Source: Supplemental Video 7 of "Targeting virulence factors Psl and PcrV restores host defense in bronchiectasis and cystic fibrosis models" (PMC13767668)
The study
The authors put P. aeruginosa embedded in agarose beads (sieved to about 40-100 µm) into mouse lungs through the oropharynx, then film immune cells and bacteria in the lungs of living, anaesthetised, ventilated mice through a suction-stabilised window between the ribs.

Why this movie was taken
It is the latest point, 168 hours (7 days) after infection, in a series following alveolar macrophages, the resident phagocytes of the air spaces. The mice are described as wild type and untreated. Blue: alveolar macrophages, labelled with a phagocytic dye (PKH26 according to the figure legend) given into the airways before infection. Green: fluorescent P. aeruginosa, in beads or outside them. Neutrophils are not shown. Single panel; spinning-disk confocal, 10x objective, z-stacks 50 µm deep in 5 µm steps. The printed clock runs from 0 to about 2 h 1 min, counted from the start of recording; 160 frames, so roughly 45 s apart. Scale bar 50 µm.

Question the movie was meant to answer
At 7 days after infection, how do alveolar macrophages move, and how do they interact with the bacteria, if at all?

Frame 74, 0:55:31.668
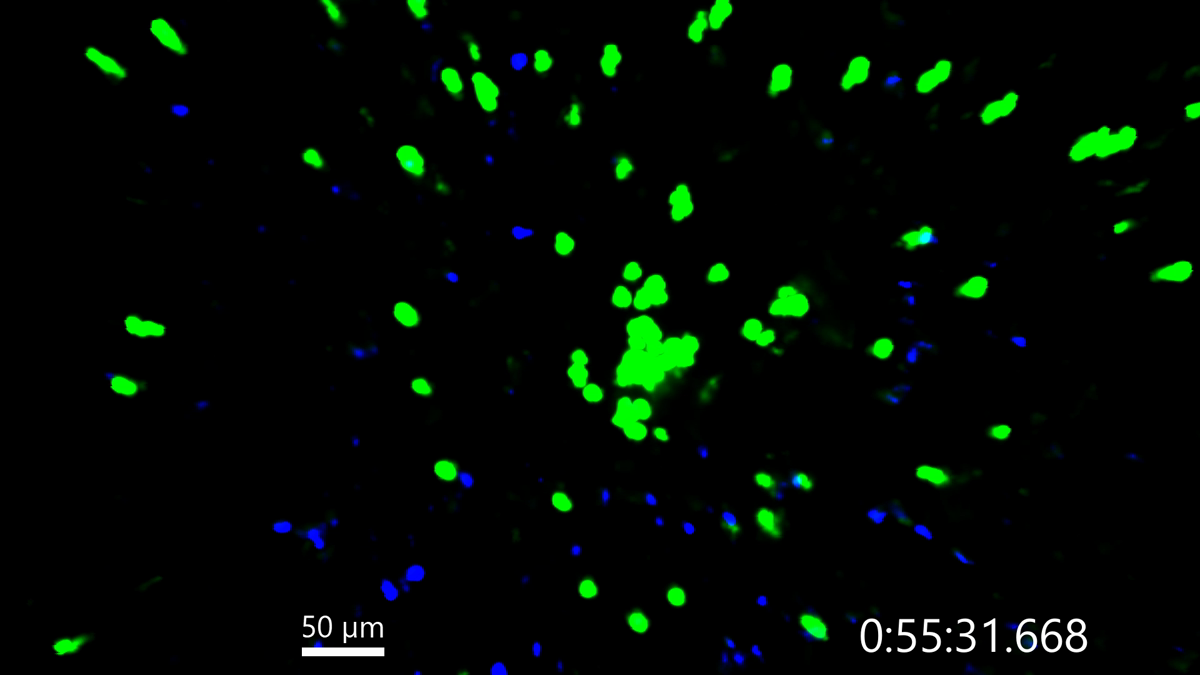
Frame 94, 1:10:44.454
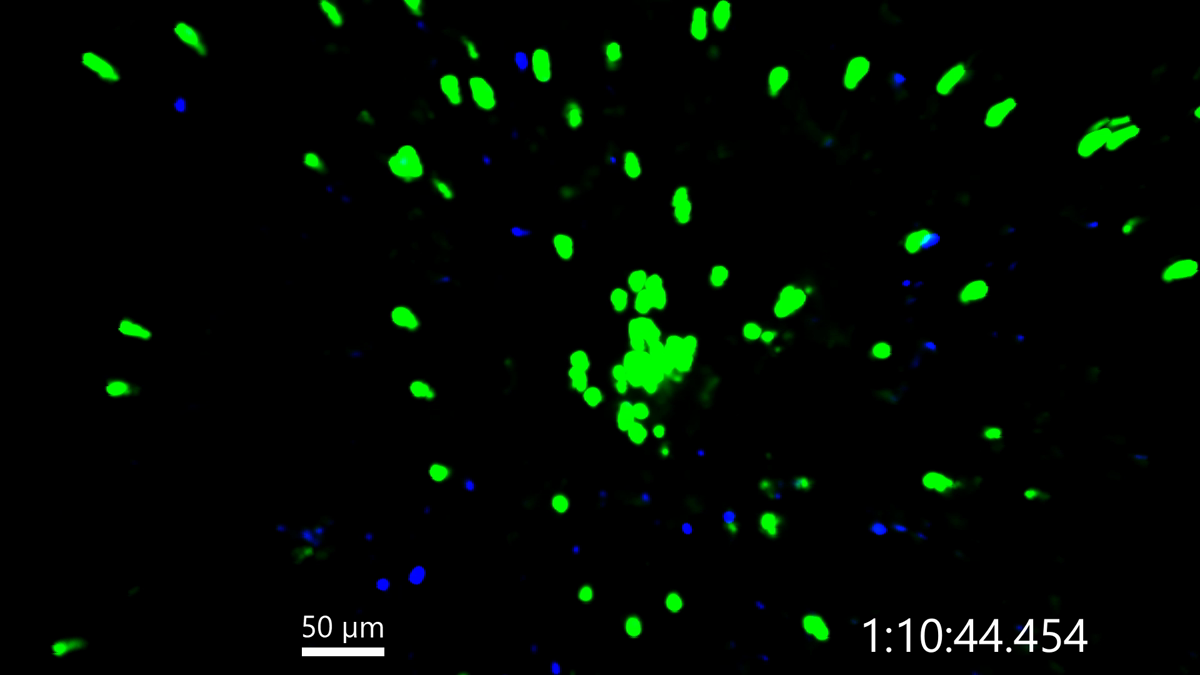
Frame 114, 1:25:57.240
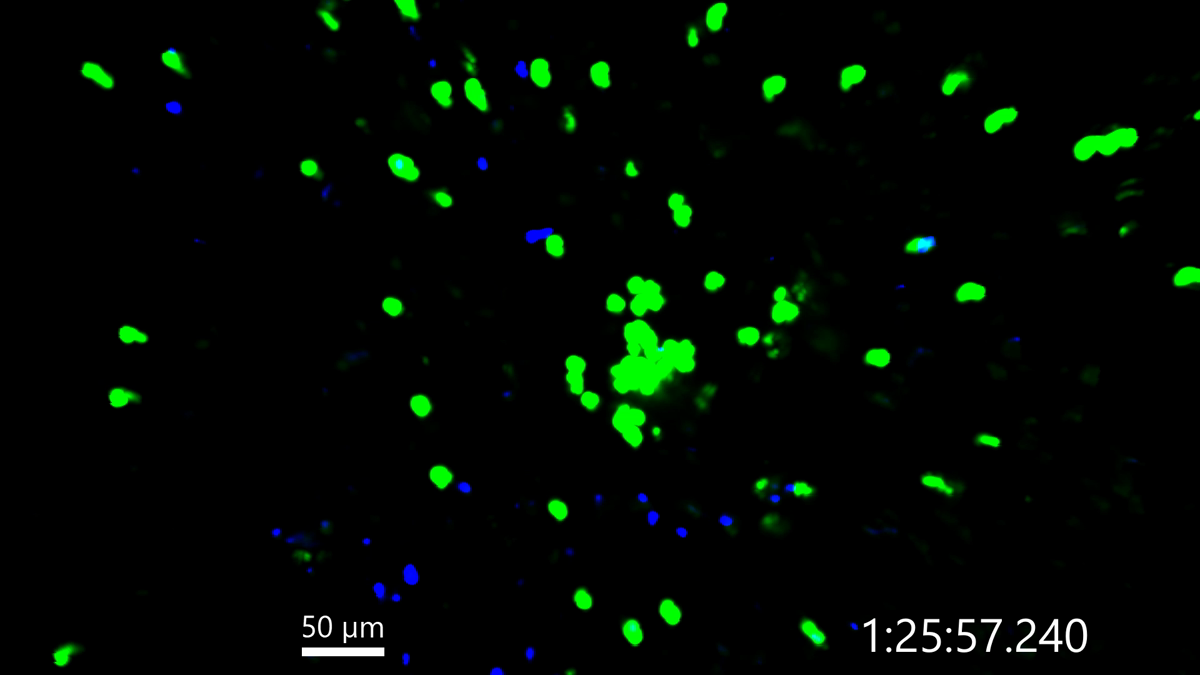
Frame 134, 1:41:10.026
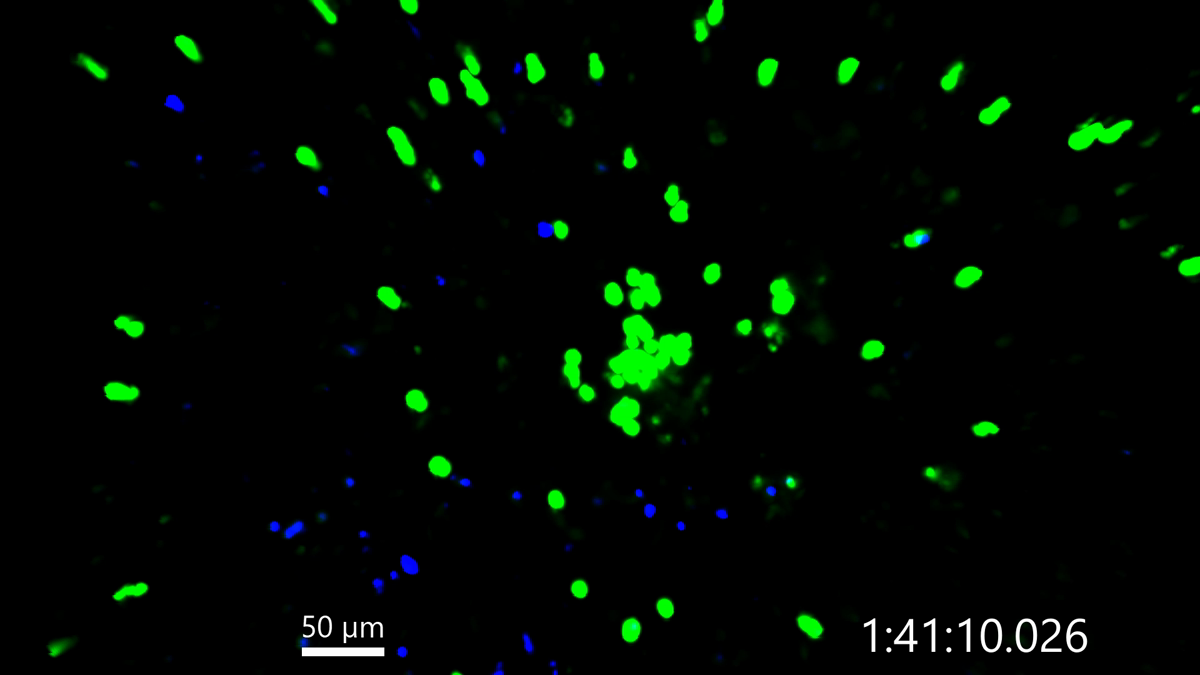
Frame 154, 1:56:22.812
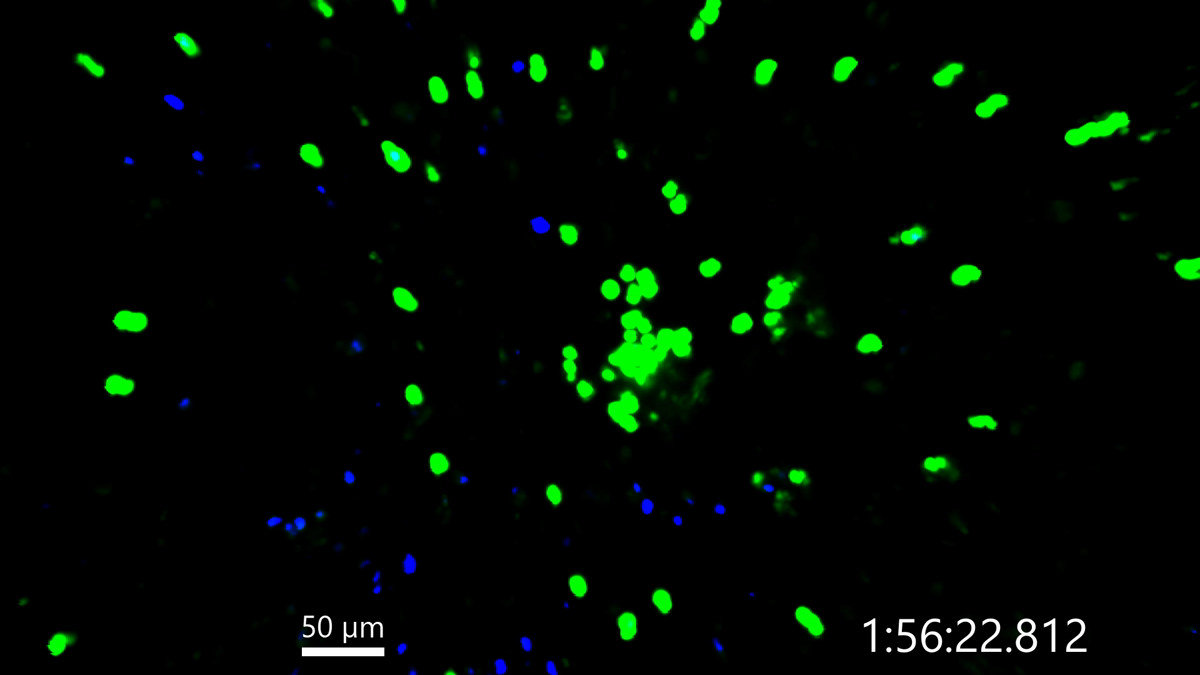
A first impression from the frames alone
A single macrophage appears to reach a bacterial body, touches it intermittently and loses it. Frames: one PKH26 body lengthens toward a bacterial body, touches it by about frame 114, then a lasting gap opens by about frame 137. Meanwhile the target swings about 12 µm around the macrophage front (earlier notes). It stays conspicuous while most other dye fades. Inference: a directed probe that fails to form a phagocytic cup, perhaps because the target is a host cell or a matrix-coated clump rather than free bacteria. Rival: part of the macrophage entering and leaving the imaged depth.

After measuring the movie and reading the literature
Macrophage touches a bacterial clump, then is left
In one mouse lung a week after infection, one dye-labelled macrophage stretched and moved about 16 µm to lie against a green bacterial clump, stayed there for about 18 minutes without visibly taking any of it up, and then stayed put while the clump moved away.

What could not be tested comes first: there are no z-slices, no membrane or actin marker and no label identifying the green body. True contact, the reason for no uptake, and aim are therefore open. The claim is one encounter, in one animal.

That encounter is there in the pixels. A dye-labelled body lies about 13 µm from a green body. From about frame 100 its front lengthens, reaching the green body at frame 111, when it is about 24 µm long. Its rear follows, the cell rounds, and the two stay together, with small gaps, until frame 135. The gap then stays open, mostly about 5-6 µm. Neighbours drifted slightly the other way. It is the only one of 51 long blue tracks to move over 12 µm in 11.4 minutes; with looser linking it is one of three among 72.

One part of the first reading needs changing. The macrophage does not withdraw. Relative to nearby tissue it stays where it arrived, while the green body swings about 12 µm up and back and ends about 16 µm from where it was touched. Perspective is too weak to make that swing, but three of 45 other green tracks make jumps of 10-12 µm, so movement of green bodies is not special to this pair. Green inside the macrophage rises by only about one grey level.

Supplemental Video 2 is the same recording with neutrophils shown. The target is not a labelled neutrophil. Neutrophils crowd the macrophage around separation, but a tenth of the field is as crowded.

Several measurements count against a directed probe. A protrusion on this side existed from frame 10 at times, the gap had varied before, the green body came about 5 µm towards the macrophage, and only 2 of 57 tracks show a wide gap, contact and separation. The target's size flickers, so separate depths remain a serious rival.

The paper says that at 7 days macrophage movement had halted and bacteria were not effectively taken up. Lack of uptake agrees; the moving macrophage is a small exception. Figures 3L and 4E could not be viewed. In culture, macrophages send long protrusions to P. aeruginosa and make no full cup round bacteria-dead cell clusters, though they take up material (PMC13645013). In the living lung they crawl to and take up particles (PMC12594175). What is left as new is a single in vivo example of approach without visible uptake.

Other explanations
1. Different depths, overlap only in projection: about 22%. For: 50 µm stack shown as a projection, flickering target size, perspective smear. Against: gap closes progressively and blue shape changes in step with contact. Not excluded.
2. Part of the macrophage entering the imaged depth rather than moving: about 12%. For: the front lobe sometimes looks separate (frames 98, 102, 108) and the signal breathes with focus. Against: the rear also advances and stays advanced.
3. Field drift or local tissue shift: under 3%. Neighbours moved slightly the other way.
4. Parallax as source of the swing: under 5%. Mean radial excess grows 0.03 px per px of radius; even the 95th percentile (22 px beyond radius 400) scales to about 6 px here, against about 20 px observed.
5. Neutrophils pushing them apart, as a contributor: about 15%, compatible with the best reading. Red occupancy round the macrophage is 0.24 in Video 2 frames 186-207 (field median 0.08), but only the 90th percentile of the field and 80th locally.

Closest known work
PMC13767668 (source, opened): same recording; reports failed phagocytosis at 7 days and says movement halted; not this encounter.
Nearest outside paper, PMC13645013 (opened, passages): macrophages in culture send protrusions averaging 34 µm when exposed to P. aeruginosa; on clusters of bacteria and apoptotic cells they form no full enclosing cup and pull bacteria off with protrusions. Same: long protrusion, target about cell size. Differs: in vitro, uptake succeeds; here in vivo, no uptake seen, cup not resolvable, target composition unknown.
PMC12594175 (opened, passages): PKH-labelled alveolar macrophages crawl to and phagocytose nanoparticles in the living lung. Same method; differs in target and in successful uptake.
PMC13117700 and PMC5700069 (not opened; abstract openings only): membrane extension coupled to migration on opsonised needles; anti-Psl antibodies against biofilm.
Left as new: one in vivo example of approach, apposition and separation without visible uptake.

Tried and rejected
Bulk drift: rejected. Parallax for the swing: rejected as sufficient. Target as a neutrophil: not supported by the red channel of Video 2. Uptake or nibbling: target area fell after contact but recovered; green in the macrophage rose only about one grey level. Neutrophil crowding as cause: within the field's spread.
Frequency: of 57 long blue tracks in Video 7, 12 have 5 or more contact frames; most are lasting overlaps or start in contact. Only 2 of 57 go from a gap over 8 µm to contact to a gap over 3 µm: this one and one at (726,517), not followed up by eye. Two more have smaller gaps (4.6 then 3.0; 3.0 then 1.8 µm). So aim and frequency are not established.
Movement in other time points: tracks above 12 µm were 2 of 67 at 6 h, 3 of 34 at 24 h, 0 of 83 at 72 h and 1 of 51 at 168 h, so one such mover per field is not unusual and supports no trend (links unchecked).

